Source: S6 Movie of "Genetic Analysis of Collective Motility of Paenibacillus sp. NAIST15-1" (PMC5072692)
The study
The authors work with a rod-shaped, flagellated soil bacterium isolated from weed roots. They delete individual genes, film cells and colonies on media of different agar concentrations, and ask what the bacterium needs to move over solid surfaces.

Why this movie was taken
It shows a strain with an in-frame deletion of cmoA, a gene coding for a large extracellular protein, and is meant to be compared with a wild-type movie made in the same way. Bacteria were spotted on the centre of a 0.6% agar plate and incubated at 37°C for 6 h. A coverslip was then placed directly on the leading edge zone of the colony, and the cells were filmed by video light microscopy. There is one panel and no fluorescent marker is described; the rods are individual bacteria. The movie plays in real time, and the printed clock runs from 15:34:58 to 15:35:08, about 10 s. Scale bar 20 µm.

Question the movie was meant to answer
How do cells lacking cmoA behave at the leading edge of the colony and in the area just inside it?

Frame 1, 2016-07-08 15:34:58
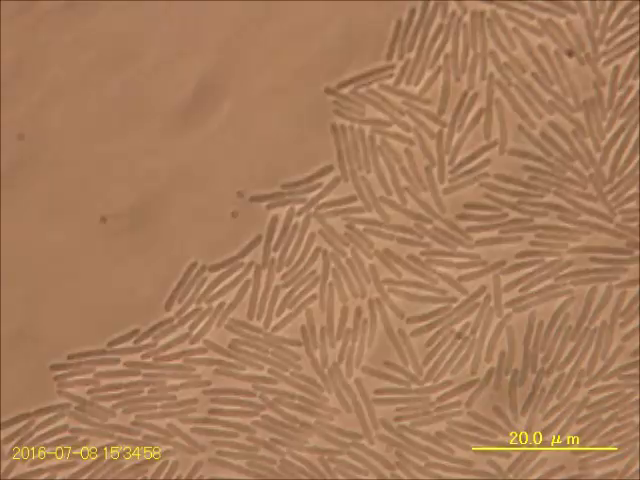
The system is the advancing margin of a bacterial colony, where single flagellated rods must work as a group to cross agar. In other swarming bacteria, rotating flagella drive cells through a thin film of liquid that the colony draws from the agar or wets with secreted products, and neighbours align into rafts that travel together and push the edge outward. The mutant lacks CmoA, a large extracellular protein. Its loss could affect surface wetting, how flagella work together, or contact between cells. The movie asks whether mutant cells still swim just behind the front, and whether the front itself moves.

At the start, the mutant has grown into a crowded sheet, mostly one cell thick, of rods roughly 6 to 8 µm long. They lie side by side in small packets whose orientations clash, leaving wedge-shaped gaps where packets meet; such alignment can come from growth and packing alone, so it does not prove motility. At the margin, many rods lie along a ragged boundary, while a few packets jut outward, and no rods lie on the agar beyond. Whether the cells are moving cannot be judged from one frame, and the coverslip may have flattened the layer or altered its fluid film.

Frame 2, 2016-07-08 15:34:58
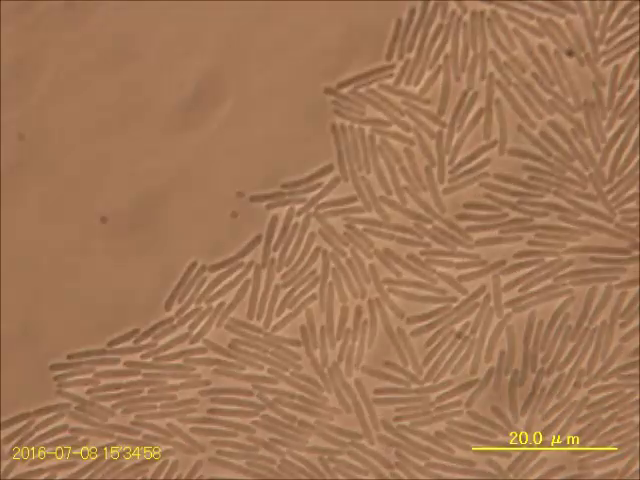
The mutant cells show no movement over this step, but the step is about a thirtieth of a second, too short to say whether they are motile. The same rods keep the same neighbours and angles, both in the packets jutting from the margin and in the sheet behind them, and rods beside wedge-shaped gaps stay in place like the rest.

In the related swarmer Paenibacillus vortex, cells circle together at about 10 µm per second (PMC2268691); even at that speed a rod would shift only about 0.3 µm here, a small fraction of its length. The stillness therefore says nothing yet about whether flagella propel these cells, whether a thin fluid film or adhesion holds them, or whether the coverslip does. What the step does give is a reference arrangement: ordered packets with open gaps into which a motile rod could slide or turn.

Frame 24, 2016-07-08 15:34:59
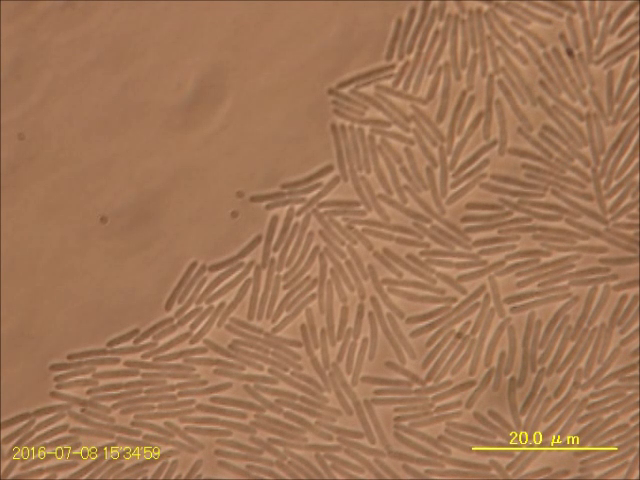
The mutant layer moves most in its interior and least at its rim, though the rim is not locked. Over about three quarters of a second, rods several cell lengths behind the margin slide past one another by roughly 1 to 2 µm, and a gap opens where neighbours in the deepest part of the sheet have rearranged. Most jutting packets and the rods lining the margin keep their places and angles. Two rim rods are exceptions: one slides about 1 µm outward into a notch between two lobes of the margin, while the tip of another draws back by about 0.5 µm from the uppermost jutting packet.

Inner rods may be swimming weakly in a wetter, crowded film, although fluid flow or pressure under the coverslip could also nudge them. A thinner film or stronger adhesion at the edge would fit the contrast, so loss of CmoA may affect the ability to advance over fresh agar more than movement itself. The slips at the rim suggest that not every edge cell is glued down. Neither film thickness nor flagella can be seen here.

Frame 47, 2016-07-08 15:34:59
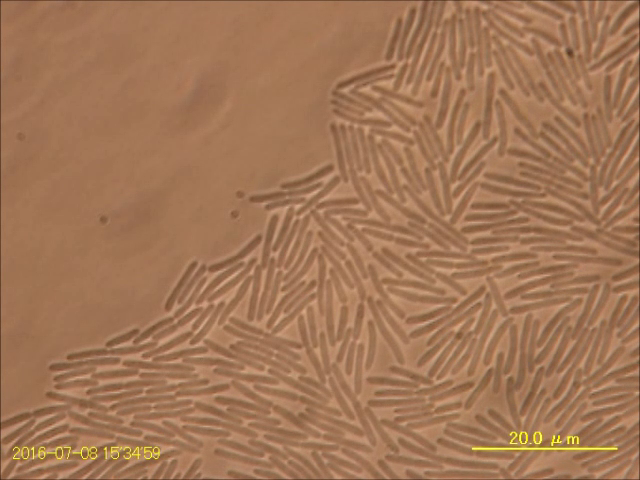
The mutant cells behind the rim keep rearranging while the margin as a whole stays put, which strengthens the split between a mobile interior and a nearly fixed edge. In about three quarters of a second, inner rods slide roughly 1 to 2 µm, still less than a body length. They do so in different ways: some slip lengthwise past their neighbours, others pivot within a fan-shaped packet, where the lowest rod steepens by about 20 degrees, and a few come to lie side by side.

Because neighbouring groups move differently, drift of the whole layer or one uniform current cannot explain this. Flagellar swimming, slowed by crowding, is more likely, though pushing between cells and local flow under the coverslip may add to it.

This motion does not carry over into advance of the front. The rod in the marginal notch edges outward by another half micrometre, but the protruding tip of the uppermost packet draws back by about as much, and the other outermost rods hold their places. Probably the edge lacks enough fluid or wetting, a step CmoA might support, but this movie alone cannot test that.

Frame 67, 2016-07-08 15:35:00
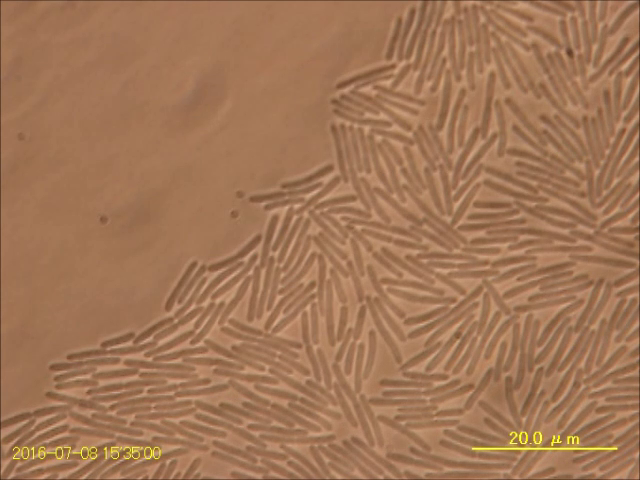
The interior of the mutant layer keeps reshuffling locally, but this yields no outward advance. In about two thirds of a second, rods at the edge of a fan-shaped packet slide lengthwise and pivot into a neighbouring gap, narrowing it. In the adjoining slanted packet, a rod next to that gap tilts about 10 degrees further. Most of the moving rods travel only about 0.5 to 1.5 µm, and gradually, with no coherent raft forming.

Gaps probably act as free space that lets a rod move until it meets the next packet, so crowding limits how far weak swimming can carry it. Pushing by neighbours or local flow could produce some of the same motion.

At the margin, the rod protruding from the uppermost jutting packet completes its withdrawal, pulling in by about 1 µm, most of it in little more than a tenth of a second, until its tip no longer sticks out beyond the packet. So abrupt an inward slide suggests that this cell was free to move, by its own thrust or a tug from moving neighbours. A pinned fluid edge could allow such inward slips while blocking exit, although how loss of CmoA would cause this remains a guess.

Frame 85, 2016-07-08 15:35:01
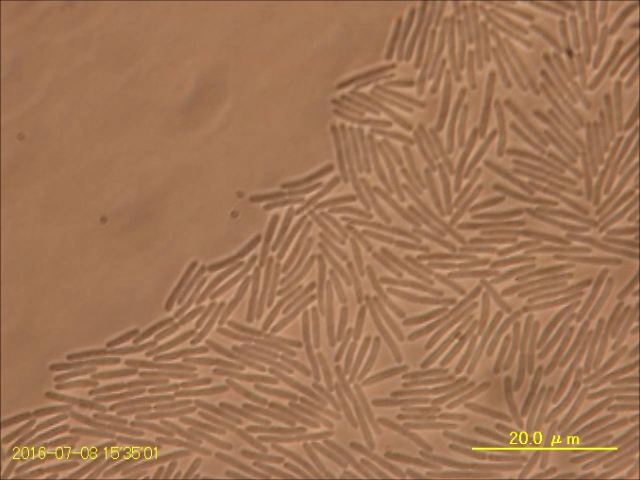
The mutant cells inside the sheet keep turning and sliding into neighbouring gaps, but this still only shuffles free space around rather than carrying cells outward. Over about 0.6 s, the uppermost rod of the flat packet, beside the fan-shaped packet, swings by roughly 20 degrees, so it parts from the rod below and a wedge opens between them. A slanted rod beside the same gap slides about 1.5 µm away from the fan, enlarging the open space. The surrounding packets mostly shift by 1 µm or less and keep their neighbours.

The turn is one-way, so it is not just Brownian jitter. Weak flagellar thrust, or pushing by neighbours, could each produce it.

Turning also occurs close to the edge: a rod just inside the uppermost jutting packet reorients until it lies nearly parallel to the agar boundary's packet rods, although the outermost tips hold still over this interval. No cell enters bare agar, which fits a barrier at the fluid edge better than general paralysis.

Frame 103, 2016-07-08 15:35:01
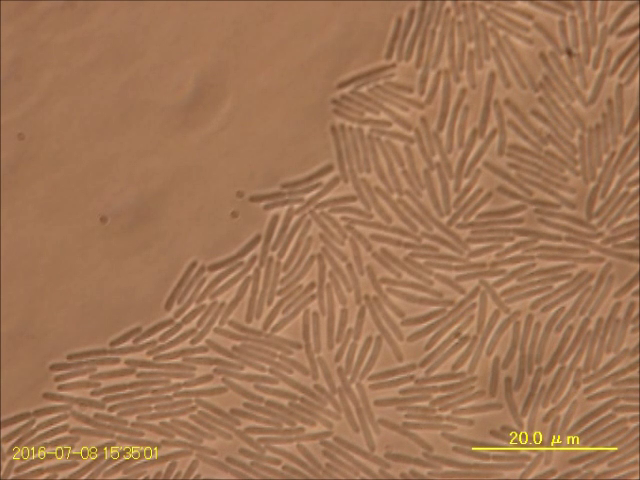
A mutant cell now leaves one packet for another, without pushing the colony outward. Over about 0.6 s, the slanted rod at the top of the flat packet keeps swinging the same way, by a further 20 degrees, until it has left the flat packet and lies parallel to the rods of the fan-shaped packet. On the other side of the gap, a rod in an upright packet slides lengthwise past its neighbours by about 2 µm into the open wedge beside the flat packet.

That slide runs at roughly 3 to 4 µm per second, about a thousand times faster than a rod could elongate, so the cell's own growth is not driving it. Flagellar thrust is the likely source, though some rods may be shoved by swimming neighbours or carried by local flow.

Contact with the fan probably stops the turning rod and lines it up there, so alignment appears to depend on which neighbours a rod meets next. The outermost cells shift by no more than about 0.5 µm and none enters bare agar, so the missing step still appears to lie at the edge.

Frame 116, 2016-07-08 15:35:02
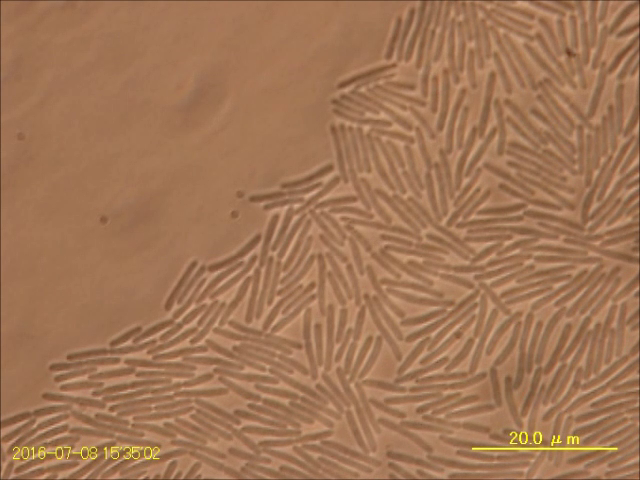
The mutant cells keep trading places inside the colony, and the space that one packet gives up is taken by another while the edge stays pinned. In under half a second, a rod slanting into the deeper end of the flat packet slides lengthwise by about 1.5 µm toward that packet, closing the small wedge between them, at roughly 3 to 4 µm per second. A rod just above it slips about 1 µm the other way, deeper into the colony.

Neighbours sliding in opposite directions along nearly the same axis suit separately propelled rods better than one shared current, though shoving by neighbours and local flow could still carry individual rods. In an upright packet elsewhere in the sheet, a few darker rods seem to overlap, perhaps because crowding pushes cells partly over one another.

Packets at the margin keep their places and no cell reaches bare agar. Loss of CmoA therefore still looks compatible with movement but not with advance, although the wild-type comparison is needed to pin this on CmoA.

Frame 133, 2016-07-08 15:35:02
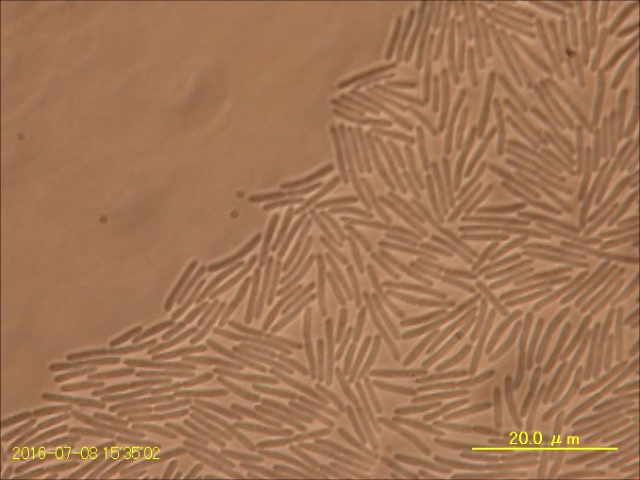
The mutant cells inside the sheet still slide at speeds that suit flagellar thrust, but each run ends where a rod meets the next packet. In just over half a second, a rod in the flat packet slips lengthwise by about 1 µm into the wedge beside the fan-shaped packet, while the rod above it slips about 0.5 µm the other way, and both stay in line with the packet. Nearby, a rod in the upright packet slides about 2 µm past its neighbours on a steeply different axis, at roughly 3 µm per second. Neighbours moving in such different directions weaken the case for one shared current, though local shoving could still move either rod.

The darkened patch elsewhere in the sheet persists as rods slide there, which supports the idea that some cells lie partly over others, so the layer may not be strictly one cell thick.

The marginal packets keep their places and no cell enters bare agar. Open space inside the colony is filled within a second, while the bare agar beyond the rim stays empty; the rim probably lacks fluid or wetting that rods need to cross it.

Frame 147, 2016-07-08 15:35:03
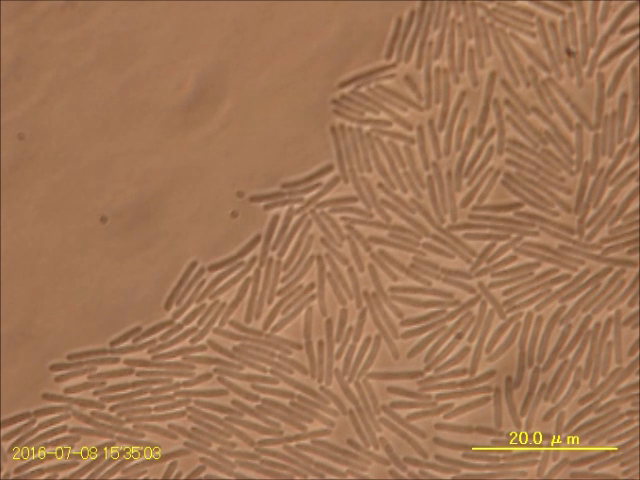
The mutant cells are now moving partly as small groups, with packets inside the sheet sliding along different axes. In about half a second, a pair of rods at the edge of the fan-shaped packet slides lengthwise together by roughly 2 µm. In the flat packet beside them, one long rod slips about 1.5 µm toward the margin while its neighbours barely move, and several slanted rods deeper in the colony drift the same way by up to about 1 µm. This softens my earlier remark that no rafts form: neighbours can travel together briefly, perhaps because aligned rods push along a shared axis, although one packet could also displace another.

Just behind a jutting packet, a nearly horizontal rod stays put at first, then swings by some 40 degrees or more late in the interval. Cells are therefore free to turn within a few micrometres of the edge, so any barrier is probably confined to the outermost rim. Marginal rods keep their places, and no cell enters bare agar.

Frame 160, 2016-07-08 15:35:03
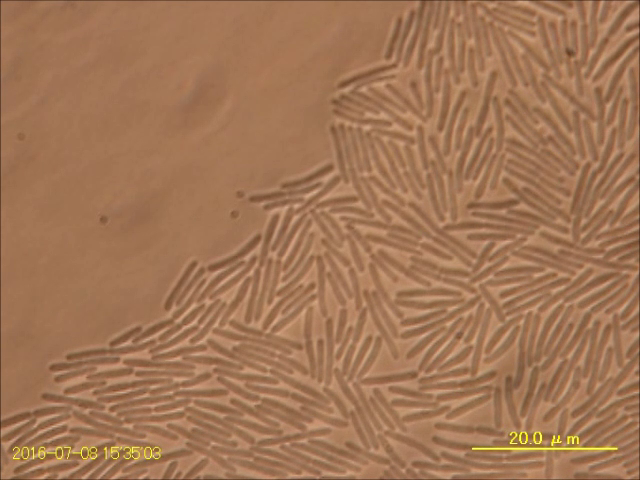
The mutant interior continues to swap free space between packets, now by turning rods as well as sliding them, while the margin stays pinned. In under half a second, leaning rods beside the triangular gap above the flat packet draw back lengthwise by roughly 1 to 2 µm and steepen by about 20 degrees. The flat rod at the base of that gap shifts by less than 1 µm. Across the slanted packet, upright rods at its far end slide and tilt the other way, changing which cells they touch.

Cells a few micrometres apart thus range from nearly still to clearly moving. This fits patchy flagellar thrust and uneven crowding better than drift of the whole layer, though shoving could turn a rod without its own flagella doing the work.

The brief group motion noted earlier does not spread into a sustained raft here. Rods along the rim keep their places and none enters bare agar. Local movement without spreading could reflect poor wetting at the edge, but CmoA's part remains untested here.

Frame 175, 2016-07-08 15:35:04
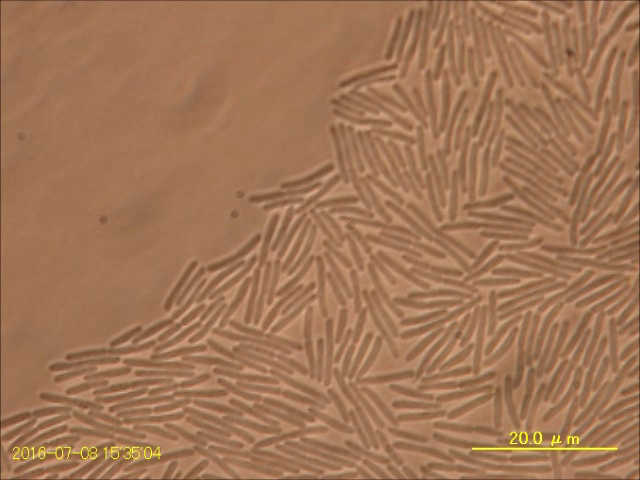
The mutant cells keep realigning with their neighbours inside the sheet, and packet boundaries shift with them. Within about half a second, leaning rods in the upright packet slide lengthwise by a micrometre or two and steepen by roughly 10 degrees, so the packet becomes more parallel. The flat rod below them, nearly still before, tilts by about 10 degrees. At the far end of the slanted packet, upright rods come to lie almost end to end with the fan-shaped packet, forming a longer aligned strip as the slanted rods beside them shift away.

Steric contact probably rotates rods into line, while flagellar thrust supplies the sliding, although shoving or local flow could do so too. Nearer the deepest cells, a separate slanted rod swings nearly upright, so the rearrangement is not confined to one patch.

This local order still does not become outward streaming: marginal packets hold their places and no cell enters bare agar. Better alignment inside is therefore not enough, over this interval, to move the front.

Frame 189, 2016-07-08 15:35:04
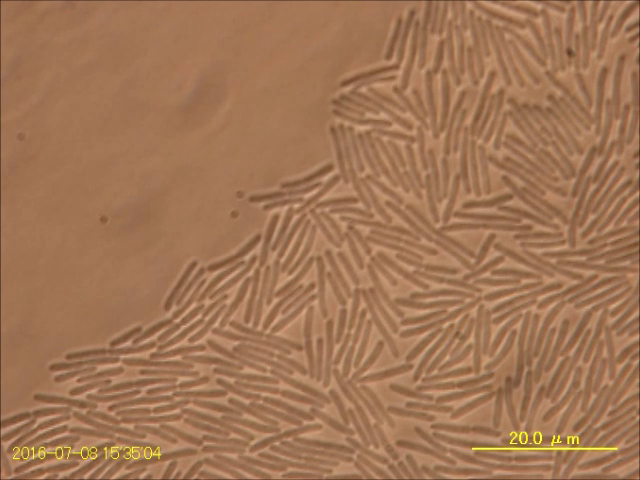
The mutant cells inside the sheet make their fastest slide so far, and one rim rod moves outward too. In just under half a second, a rod at the base of the flat packet slides lengthwise about 4 to 5 µm deeper into the colony, slowly at first and then in a burst exceeding 10 µm per second, leaving an open triangle behind it. The rod beneath it slides about 3 µm the same way. Nearby, rods of the slanted packet shift by smaller amounts and a gap opens at their ends, while the upright rods beside it straighten and lean slightly the other way.

A burst of this speed lies in the range of flagellar swimming: Paenibacillus vortex cells swim in liquid at up to about 10 µm per second (PMC2268691). It starts as free space opens ahead of the rod, so crowding rather than weak thrust may be what usually holds these cells back. Neighbours could still be dragging or pushing some of them.

At the margin, the rod that had slid into the notch edges its tip outward again by nearly 1 µm, mostly at 2 to 3 µm per second. It stays beside its neighbours and no cell breaks away, which would fit a fluid edge that yields slightly but still confines the rods; that remains a guess.

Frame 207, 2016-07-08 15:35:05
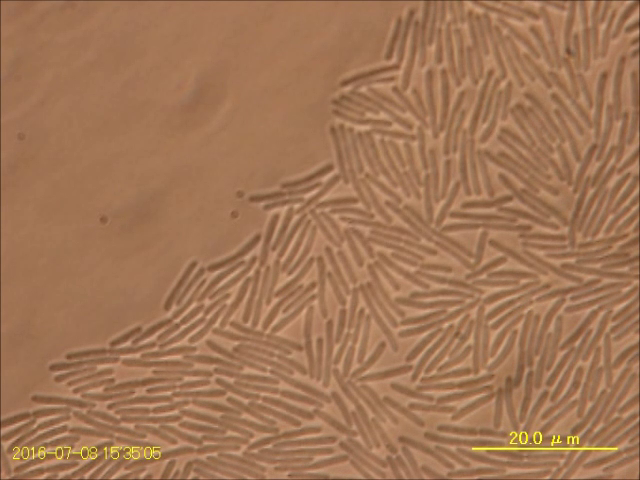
The mutant interior keeps converting free space into small turns and slides, and the steps are uneven in time. Over about 0.6 s, a short rod standing alone in the gap under the flat packet swings roughly 15 to 20 degrees toward upright, mostly early, then holds that angle although open space remains around it. A brief burst of flagellar thrust or a nudge from a neighbour could explain this; steady drift fits less well.

In the slanted packet, upper rods slide by 1 to 2 µm and steepen by about 10 degrees, so the packet fans out and its stepped end partly breaks up. A rod in the leaning packet beside it separates from its neighbours. Alignment between rods therefore seems transient, suggesting that cells are not firmly glued together.

Just behind the rim, a few rods shift by about 1 µm and a small gap opens, but the outermost cells essentially hold their places and none enters bare agar. Confinement at the edge remains the likeliest reading, with CmoA's role still untested here.

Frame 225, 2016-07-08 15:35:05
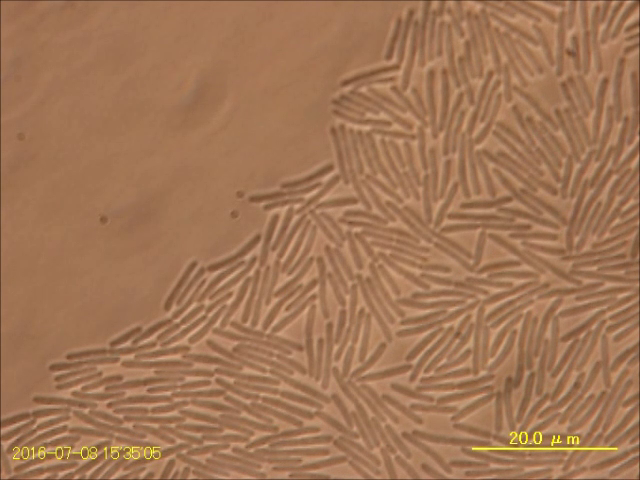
The mutant cells deep in the sheet are moving as a small cluster, which passes free space from one side of a packet to the other. Within one clock second, several upper rods of the slanted packet slide together by roughly 2 to 3 µm, deeper into the packet and away from the cells above, and become steeper. An open space several micrometres wide grows behind them, while the wedge between them and the leaning packet narrows.

In that wedge, a short rod swings steadily through upright by about 30 degrees or more until it lies parallel to the leaning rods. The cluster's arrival probably pushes it round and contact then aligns it, though its own flagella could contribute. Flagellar thrust remains the likeliest source of the cluster's slide, with local flow an alternative.

The group motion stays a few cells wide. The rods in the flat packet shift much less, the marginal rods hold their places, and none enters bare agar, so interior movement still does not become advance.

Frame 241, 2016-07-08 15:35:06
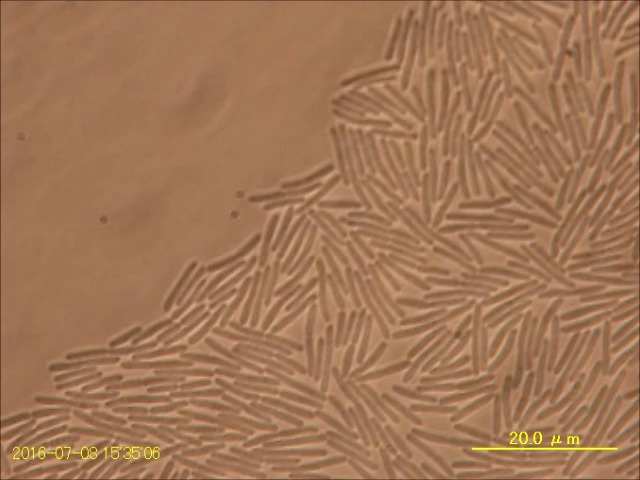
The mutant cells inside the sheet are still turning and sliding where a packet leaves them room. In about half a second, the short rod standing alone in the gap under the flat packet passes through upright and tips the other way, by some 40 to 45 degrees in all, slowly at first and fastest at the end. It turns inside open space, so alignment against a neighbour along its side cannot explain the whole swing. Uneven flagellar thrust or a knock at one end could, as could local flow.

Deeper in the colony, several leaning rods slide together about 2 µm toward the end of the flat packet and tilt by some 15 to 20 degrees, progressively, forming a tight parallel bundle. Here contact probably keeps the rods aligned while thrust or shoving moves them. Group motion thus recurs in separate patches, but remains brief and only a few cells wide.

At the margin, the rod in the notch slips back by about 0.4 µm, so it does not keep the ground it gained. The other marginal rods hold their places and no cell enters bare agar, so the contrast between a mobile interior and a confined edge persists.

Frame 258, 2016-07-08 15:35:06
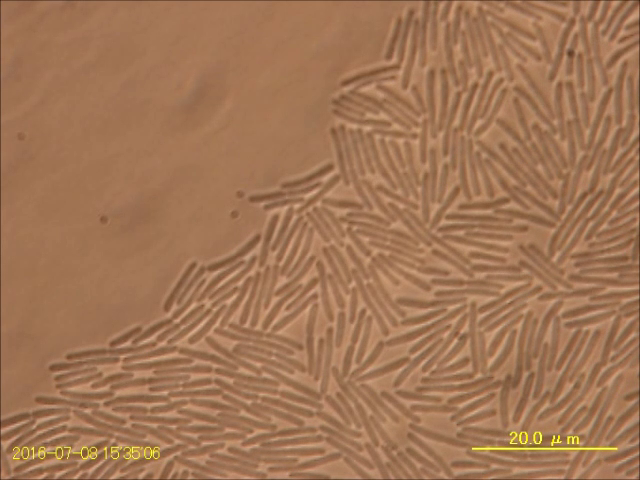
The mutant cells deep in the sheet are re-sorting between packets: some leave one alignment and join another within less than a second. Beneath the flat packet, slanted rods swing progressively by roughly 10 to 20 degrees until they lie nearly parallel to it, so the packet gains a stack of short flat rods. Next to them, a few oppositely slanted rods draw together into a tight bundle, and open space appears between this bundle, the flat packet's end and the leaning rods.

Contact probably brings the joining rods into line, while flagellar thrust or shoving supplies the motion. The topmost flat rod barely moves, so one current carrying the whole patch is unlikely, though finer local flow could contribute.

Further up, the slanted packet pulls away from the upright packet by about 1 to 2 µm and its rods steepen slightly, widening the gap between them. These cells are therefore not rigidly bound to their neighbours. The marginal rods hold their places and none enters bare agar, so the interior still reorganises without advancing.

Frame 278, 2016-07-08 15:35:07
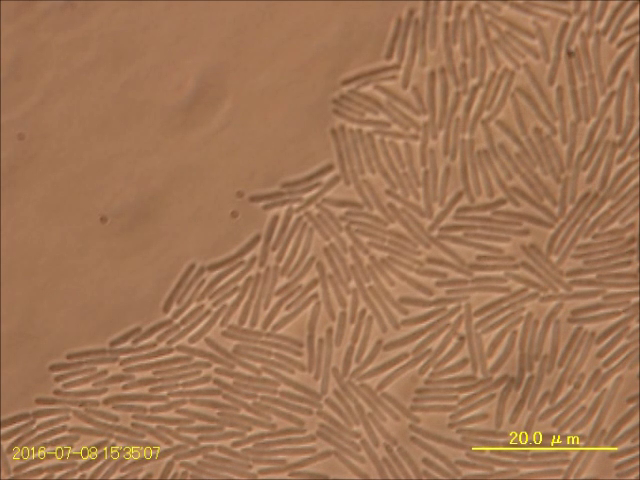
The mutant interior is still passing free space between packets, and contact is packing some rods into tighter order. Over about two thirds of a second, leaning rods in the upright packet slide lengthwise by roughly 1 to 2 µm, away from the fan of slanted rods below. The space between them widens as some of the short rods in that fan steepen. Elsewhere, the short flat rods that recently joined up now form a neater stack, and a clear wedge opens between them and the neighbouring slanted rods. Flagellar thrust probably supplies the sliding and steric contact the alignment, although shoving or local flow remains possible.

The dark crossings in the crowded upright group now involve more rods, which supports partial overlap: crowded cells probably ride over one another there.

Just behind the rim, a rod slips by about 1 µm along its packet. The jutting packets hold their places and no cell enters bare agar, so even motion this close to the edge does not advance it.

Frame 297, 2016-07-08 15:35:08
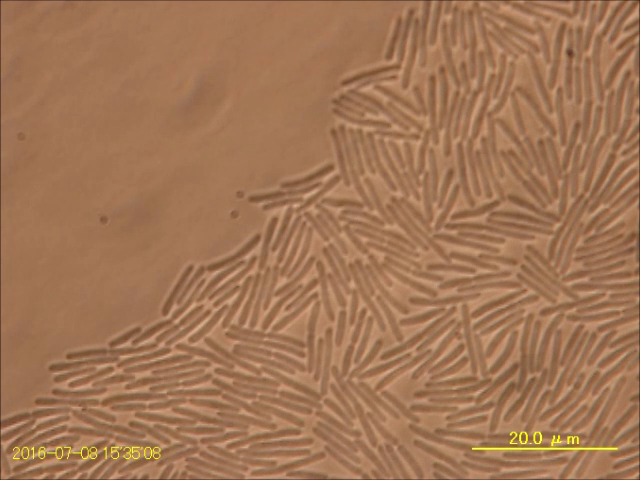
The mutant cells are still rebuilding packets by contact inside the sheet while the front stays put. Over about 0.6 s, slanted rods above the flat packet's deeper end tip progressively toward flat and settle almost parallel to it. The leaning packet next to them steepens by roughly 10 degrees, and an oblique bundle below becomes a clearer stack of parallel rods. Nearer the margin, a tilted rod at the other end of the flat packet swings about 15 to 20 degrees toward upright. Turns in such different senses suit separate pushes, with flagellar thrust probably supplying motion and steric contact the alignment, although shoving or local flow remains possible.

The jutting packets keep their places in this interval, and no cell has broken away onto bare agar over the roughly 10 s filmed. Mutant cells can therefore move, but only locally, without sustained rafts or advance of the front. Poor wetting at the edge could explain this, but so could coverslip confinement; attributing it to CmoA needs the wild-type movie.

